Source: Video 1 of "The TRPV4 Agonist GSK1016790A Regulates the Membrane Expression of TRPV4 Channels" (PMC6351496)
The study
The authors work with TRPV4, a non-selective cation channel, in human umbilical vein endothelial cells (HUVECs) and in HEK293 cells stably expressing TRPV4. They use GSK1016790A (GSK101), a selective TRPV4 agonist, and combine calcium imaging, TIRF microscopy, BRET and surface biotinylation to study how the cells and the channel respond to it.

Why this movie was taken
It is part of the basic description of the calcium response to the agonist in HUVECs. According to the methods, cells in microscopy experiments were loaded with the calcium dye Fluo-4 AM (green, brighter when cytosolic calcium rises), imaged at baseline, and then given agonist. The movie opens with a title card, followed by a single wide field of many cells. A label with an arrow reads "100 nM GSK101". Scale bar 100 µm. A clock is printed at lower right (23:10 in the last frame); its units and the frame interval are not stated.

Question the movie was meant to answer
Does the calcium signal of HUVECs change when GSK101 is applied, and if so, when, in which cells and for how long?

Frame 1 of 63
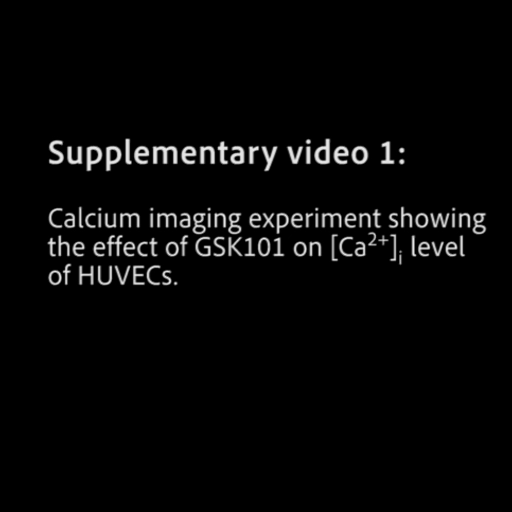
Human umbilical vein endothelial cells line the inside of a vessel in life and grow as a flat sheet in culture. They hold free cytosolic calcium near 100 nM, roughly ten-thousandfold below the fluid outside, by pumping it out across the plasma membrane and into the endoplasmic reticulum. TRPV4 in the plasma membrane is one gate in that barrier: when it opens, calcium and sodium run down their gradients into the cell. In other endothelial work, this entry drives nitric oxide production, potassium-channel opening and vessel relaxation, and excessive entry loosens cell junctions. Entering calcium can also trigger further release from the reticulum through IP3 receptors, and high calcium can in turn restrain the channel.

The experiment opens TRPV4 directly with GSK101, bypassing its natural stimuli, and lets Fluo-4 report cytosolic calcium cell by cell. A sustained rise would suggest continuing entry that outpaces the pumps; a brief one, channel inactivation or removal, or strong clearance; repeated spikes, store cycling. Fluo-4 alone cannot separate entry from release.

No cells are visible yet: this frame is only the title card, naming GSK101 and intracellular calcium in HUVECs, so their resting state remains to be seen.

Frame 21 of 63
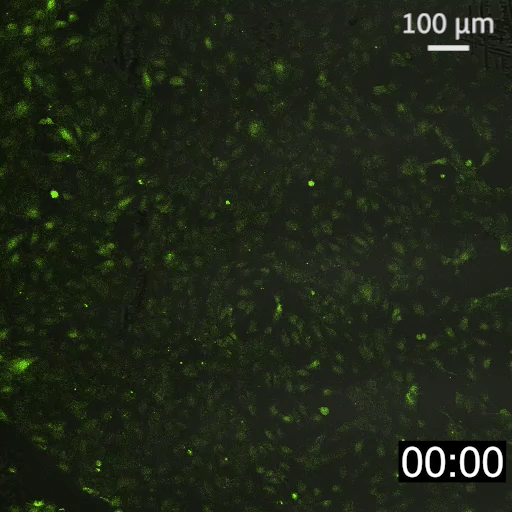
The endothelial sheet is at rest: most HUVECs hold cytosolic calcium low, so Fluo-4 is only faint across hundreds of cells as the clock reads 00:00, and no agonist label has appeared. Low signal with the dye present fits pumps keeping pace with whatever leaks in, with few TRPV4 channels open, although a single frame cannot show whether individual cells are spiking.

The cells are not uniform. Scattered flat, elongated cells are moderately brighter, which could mean higher resting calcium, a spontaneous transient caught by chance, or simply more dye or a thicker cell body, since Fluo-4 intensity is not ratiometric. The few small, round, intense bodies are probably dying or detached cells that have lost calcium control, or debris, and should not count as responders. The layer also has sparse patches, notably toward one side, so later responses can be compared between crowded and isolated cells.

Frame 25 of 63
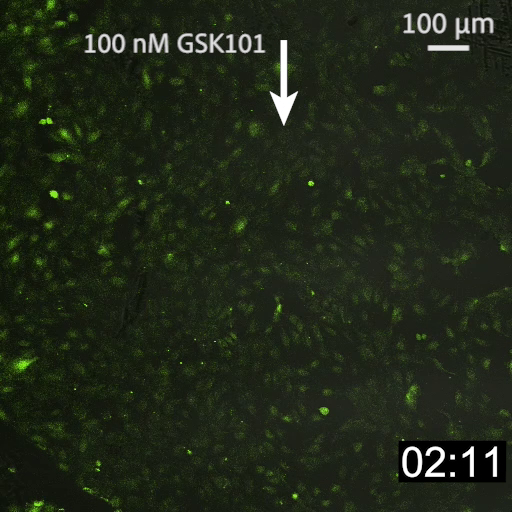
The endothelial sheet is still at its pre-agonist baseline: across two minutes (reading the clock as minutes and seconds), most HUVECs keep cytosolic calcium low and the field as a whole does not change. Clearance therefore keeps pace with resting leak. The GSK101 label first appears at 02:11 with no sheet-wide rise, so the drug has probably only just been added and has yet to reach the cells or open enough TRPV4.

Rest is not silence, however. One cell in the upper middle of the sheet brightens more than threefold from 00:00 to now. A round cell beside a lower gap jumps within the first 32 s and has mostly faded again by 02:11. A two-lobed cell near the crowded edge roughly doubles its signal by 01:05 and stays high; it had two lobes from the start, so this is a calcium change and not a division. A few other cells fade while their neighbours stay dim. This fits asynchronous spontaneous transients, perhaps from IP3-driven store release or brief channel openings. It also shows that a rounded cell is not necessarily a dead one. These isolated changes cannot be credited to GSK101; a drug response should recruit many cells together.

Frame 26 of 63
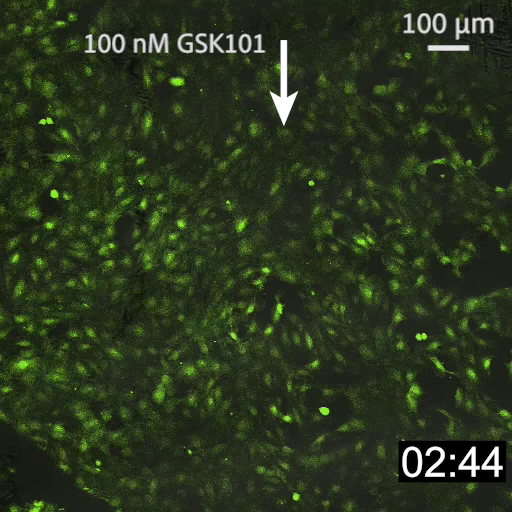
The HUVEC sheet has switched from isolated, asynchronous activity to a collective calcium rise: within about 33 s of the GSK101 label, roughly four in five visible cells brighten in Fluo-4. This recruitment is what one expects if the agonist opens TRPV4 and calcium enters faster than the pumps remove it, probably with some store release added. In other work on HUVECs, the GSK101 response disappears without extracellular calcium or with a TRPV4 blocker (PMC7845413). This movie has neither control, so a mechanical effect of adding the solution could contribute.

The rise is graded. One cell near the top goes from dim to intense, many rise moderately, and some stay weak, perhaps through differences in channel number, clearance, dye or drug arrival. The more crowded side is ahead of the rest of the sheet, which suggests that the drug reaches it first, although one frame cannot resolve a travelling front. Density itself is not the reason: within the same region, cells in sparse surroundings rise about as much as crowded ones, so dense packing is not required.

A few cells that were bright before the drug hardly change, perhaps because their calcium or dye signal was already high, while the upper-middle cell that had been climbing goes on rising. Some small round bodies also barely change and may be dead cells or debris, but a pair of rounded cells on the sparse side brightens strongly and is clearly alive.

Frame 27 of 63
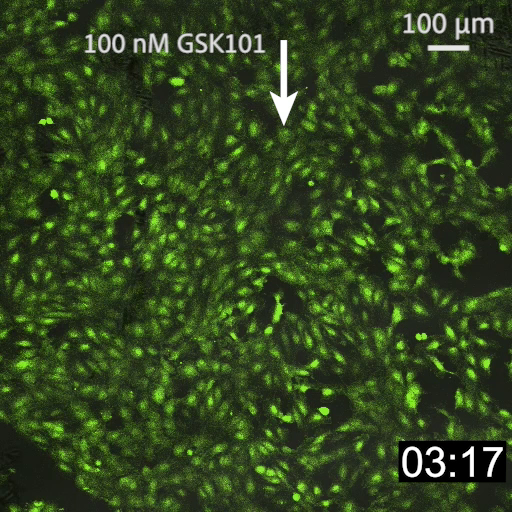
Calcium entry still outpaces clearance across the HUVEC sheet. Between 33 and 66 s after the label, Fluo-4 brightens further in almost every visible cell, including many that were barely detectable at 02:44. Most of the weak cells in my last note were therefore late or slow responders rather than non-responders, so functional TRPV4 is probably widespread in this population.

A rise still building after a minute fits continuing influx through open channels better than one synchronous store discharge, which usually peaks within seconds. Gradual drug mixing or staggered store release could also stretch it out.

Cells beside the sparse patches brighten strongly, some from almost nothing, so the response does not need a full ring of neighbours. The gaps look sharper mainly because their bordering cells now show up, which is not evidence of retraction. Signal is strongest over cell centres, where the cell is thickest and calcium can also reach the nucleus. The paired round bodies stay unchanged, though they may be saturated.

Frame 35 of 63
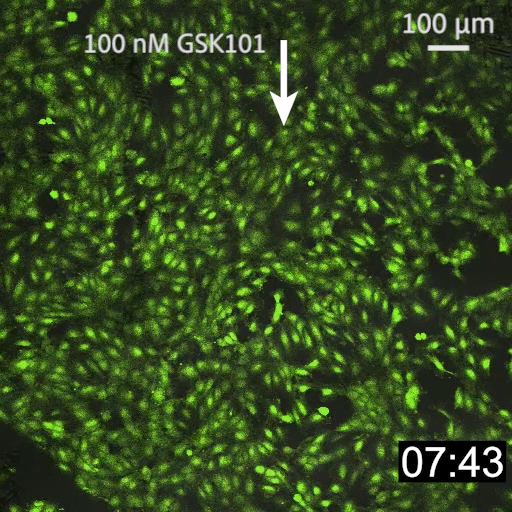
The HUVEC sheet has moved from a rise into a plateau: calcium entry and clearance now roughly balance at a much higher level than at rest. Fluo-4 climbs a little further in many cells until about 05:00, mostly in the first half minute or so, then changes little through 07:43, five and a half minutes after the label. The sheet as a whole shows neither a return to baseline nor synchronized oscillation.

A single emptying of stores would normally be cleared within a few minutes, so continuing influx is the better explanation, probably through TRPV4, perhaps with store-operated entry added. Calcium-dependent inhibition or removal of channels may already have begun, but has not ended the signal; near-saturated dye could also hide a partial decline.

A few cells, including one at the top edge, become intensely bright and look more compact, possibly from overload and rounding. The large gaps keep nearly the same outlines, so widespread retraction is not evident.

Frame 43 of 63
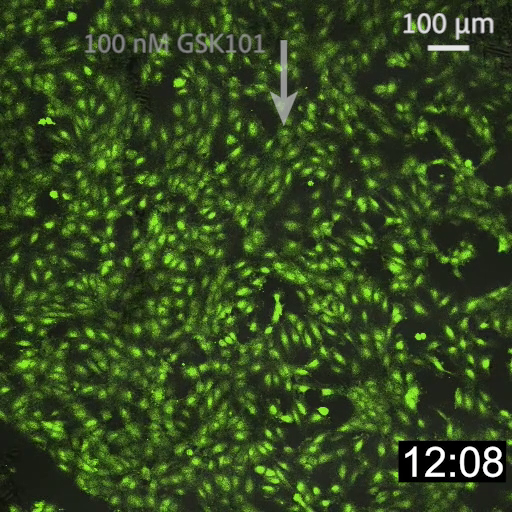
The HUVEC sheet holds its calcium plateau: ten minutes after the label appeared, nearly every responding cell is still far above its resting Fluo-4 level. There is no abrupt fall, collective oscillation or return to baseline. Between 07:43 and 12:08 the bright cell centres even gain slightly, while the weaker signal around them dims a little. The fading label is not evidence of washout, so agonist is probably still present.

Holding calcium this high against continuously working pumps requires continuing entry, which makes a single store discharge still less likely. Fading margins with steady centres do not look like falling calcium, which should dim both. They fit cells that are beginning to draw in and thicken, although near-saturated dye could hide a modest loss in the centres. Fluo-4 cannot show whether TRPV4 channels are inactivating or leaving the surface.

One cell on the plateau does behave differently: the upper-middle cell that began rising before the drug has lost about two thirds of its peak signal. Most cells stay in place, including those around the large gaps. The intensely bright cell beside the gap near the top moves back from it by about 5 µm and looks rounder, perhaps from calcium-driven contraction or injury, but the sheet as a whole does not visibly detach.

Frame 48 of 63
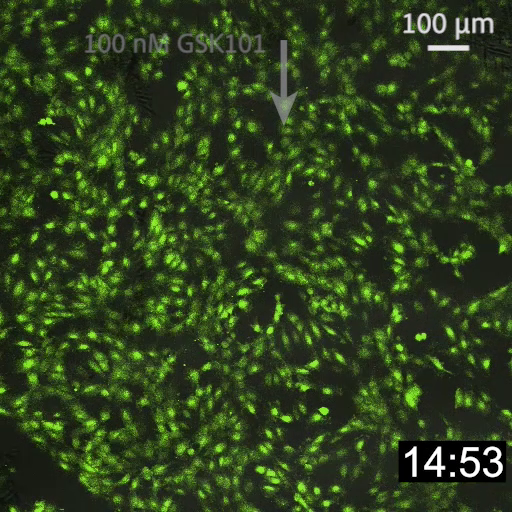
The HUVEC sheet loses its continuity while calcium stays high: nearly 13 minutes after the label, most cell centres are still about as bright in Fluo-4 as on the plateau, but darker spaces open between cells. The change starts abruptly between 12:41 and 13:14 and continues to the present, so that nearly empty area grows from about 17% to 28% of the field. Neighbours draw into clumps and strands in several regions, the broad cluster beside a gap in the lower part of the sheet becomes narrower as its margin pulls back, and the intensely bright cell near the top gap rounds up and retreats about 10 µm.

Sustained calcium probably drives this. In other work on HUVECs, GSK101 lowers the electrical resistance of the layer within 30 minutes, and a TRPV4 blocker prevents it (PMC7845413). The usual explanation is that calcium–calmodulin activates myosin light-chain kinase, actomyosin pulls on the cell edge, and junctions and adhesions yield. Falling signal in thin margins exaggerates the gaps, but cells move in different directions while isolated bodies nearby stay fixed, so real retraction is taking place and not only drift. Fluo-4 shows neither junctions nor myosin, so the mechanism remains inferred, and the persistently bright centres argue against calcium having been cleared.

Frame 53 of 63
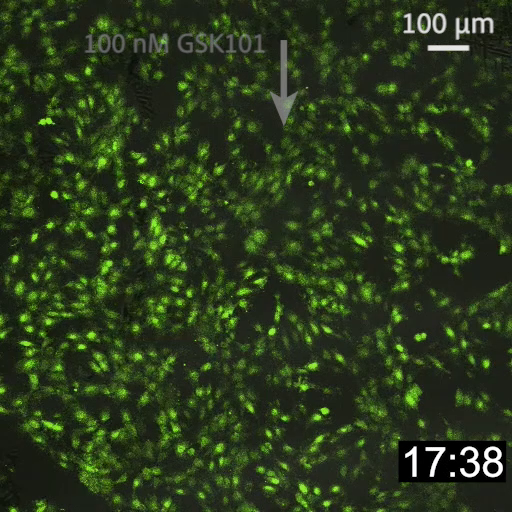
The HUVEC sheet is leaving its plateau: about fifteen and a half minutes after the label, the Fluo-4 rise in the typical cell has fallen to about two thirds, and nearly a third of cells have lost more than half of theirs. The loss is uneven. Cells on the crowded side largely keep their signal, while those elsewhere fade more. This could mean that entry is losing ground to clearance as TRPV4 inactivates or leaves the surface; in HeLa cells made to express TRPV4, GSK101 does both (PMC3038856). Bleaching probably plays a smaller part, because small bright bodies that ignored the agonist fade much less, although their near-saturated signal could hide some loss.

Some cells fade in a way that suggests injury. A bright cell bordering a lower gap shrinks to a faint remnant in under three minutes, and its neighbour becomes lobed, as a blebbing cell does. The intensely bright cell near the top gap and a tapered cell beside a rounded pair on the sparse side also shrink and dim. Dye leaking through a damaged membrane is a likely cause, but recovery of calcium control is possible.

Gaps darken further, yet most cell centres barely move in this interval, so fading margins explain much of the present opening and retraction continues only locally.

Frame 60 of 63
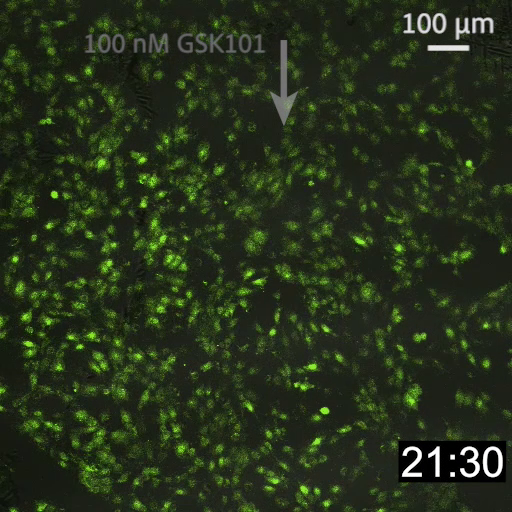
The HUVEC sheet continues its slow descent from the calcium plateau: nineteen minutes after the label, the typical cell keeps a little over a third of its Fluo-4 rise. There is no abrupt sheet-wide fall or synchronized oscillation, and many cell centres still stand above their faint pre-drug level. Clearance is probably gaining on entry as TRPV4 inactivates or leaves the surface.

Part of the fading may not be calcium, however. The small round bodies that ignored the agonist dim by only some 5 to 12% over these four minutes, so bleaching or focus drift can explain a part but probably not all of the loss. Some cells that were bright at rest have now dropped below their own pre-drug signal, and a few others survive only as faint rings with a dark centre. Both suggest that those cells have lost dye and may be damaged. The two-lobed cell near the crowded edge, bright since before the drug, is fading too.

The loss is not uniform: cells in the crowded region hold their signal better than many elsewhere, and a few compact cells stay intense. The round cell beside a lower gap is one of them; it spiked and faded before the drug but now does not come down, so it may be failing to control calcium, or its dye may be saturated.

Most cell centres keep their positions, so any retraction has nearly stopped.

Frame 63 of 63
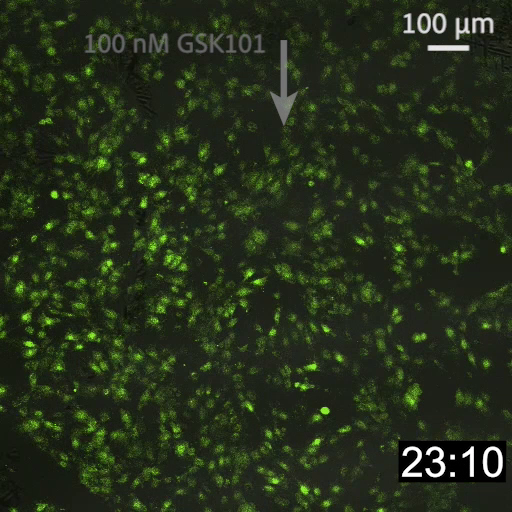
The HUVEC sheet ends the recording still on its slow descent: 21 minutes after the label, the typical cell keeps about 30% of its Fluo-4 rise, only slightly less than at 21:30. Some calcium entry therefore probably persists in these cells, although fewer TRPV4 channels may be open at the surface. About a fifth of cells are back near rest, mostly in the sparse regions, where recovery and dye loss look alike.

The rounded cell beside the lower gap stays intense while its neighbours fade, which suggests failed calcium control or saturated dye rather than recovery. Cells around the gaps keep their places, so no further retraction is evident.

Across the movie, nearly all visible HUVECs respond within about a minute of the label, plateau by about 05:00 and hold until about 12:40. The sheet then retracts, and the signal declines from there, with most cells still above baseline at the end. That fits prolonged TRPV4 activation with partial channel inactivation or removal, together with injury and dye loss in some cells. Separating these from stronger clearance needs a blocker, calcium-free medium, a membrane-integrity dye and direct measurement of surface channels.

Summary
HUVECs keep cytosolic calcium low by pumping out what leaks in. TRPV4 is a gate in that barrier, which GSK101 opens, and Fluo-4 reports the balance between entry plus store release and clearance. Reading the clock as minutes and seconds, most cells were faint from 00:00 to 02:11, apart from a few asynchronous transients. By 02:44, about 33 s after the label appeared, some four in five cells had brightened, with the crowded side ahead. By 03:17 nearly all visible cells had joined, and the signal reached a plateau by about 05:00.

The cell centres held or slightly increased that level through 12:08, which implies continued calcium entry. Between 12:41 and 14:53 the sheet pulled apart: cells drew into clumps, gaps opened and some cells retreated by about 10 µm while their centres were still bright. The signal then fell steadily, to about two thirds of the rise at 17:38 and about 30% at 23:10, fastest in the sparse regions. Channel inactivation, loss of surface channels or stronger clearance could explain the decline. Bleaching probably adds less, since bodies that ignored the drug faded less, but dye loss from damaged cells is likely in some.

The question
Yes, calcium signal changes after GSK101. It rises within about 33 s of the label (frame 26), spreads to nearly all visible cells by about 66 s (frame 27), plateaus by about 05:00 (still high in frames 35 and 43), and declines from about 13:00 (frames 45 to 63). Most cells are still above rest after 21 min, though about a fifth are back near it. Crowded cells and those beside gaps both respond, with varying strength.

The movie answers when and in which cells clearly, within its 33 s sampling. It answers duration only partly, because recording ends before recovery and dye loss, cell movement and bleaching contribute to the fading. It cannot by itself prove that TRPV4 is responsible, since it has no vehicle, blocker or calcium-free control; separate work on HUVECs supplies the last two (PMC7845413).

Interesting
First, a few cells changed calcium asynchronously before the drug. A round cell beside a lower gap jumped and faded within two minutes, and an upper-middle cell rose more than threefold. IP3-driven release or spontaneous channel openings could cause this. I am fairly sure these are real transients. Faster imaging with a TRPV4 blocker or store depletion would identify the source.

Second, cells differed in onset and strength: some were bright at 02:44 while others rose only by 03:17, and the crowded side led. Local density did not explain it, so drug arrival is a good candidate, with channel number and clearance as others. Ratiometric imaging under rapid perfusion, followed by TRPV4 staining of the same cells, would test it.

Third, the sheet retracted abruptly about ten and a half minutes after the label, before calcium fell. Afterwards some bright cells beside gaps faded and shrank, including the one near the top gap and an elongated one in the central gap, one bordering a lower gap collapsed to a remnant, and a few became faint rings. Overload could be driving contraction and then damaging membranes. I am fairly sure of the retraction and the signal loss but unsure of injury. A membrane-integrity dye, VE-cadherin imaging and a myosin light-chain kinase inhibitor would separate these.

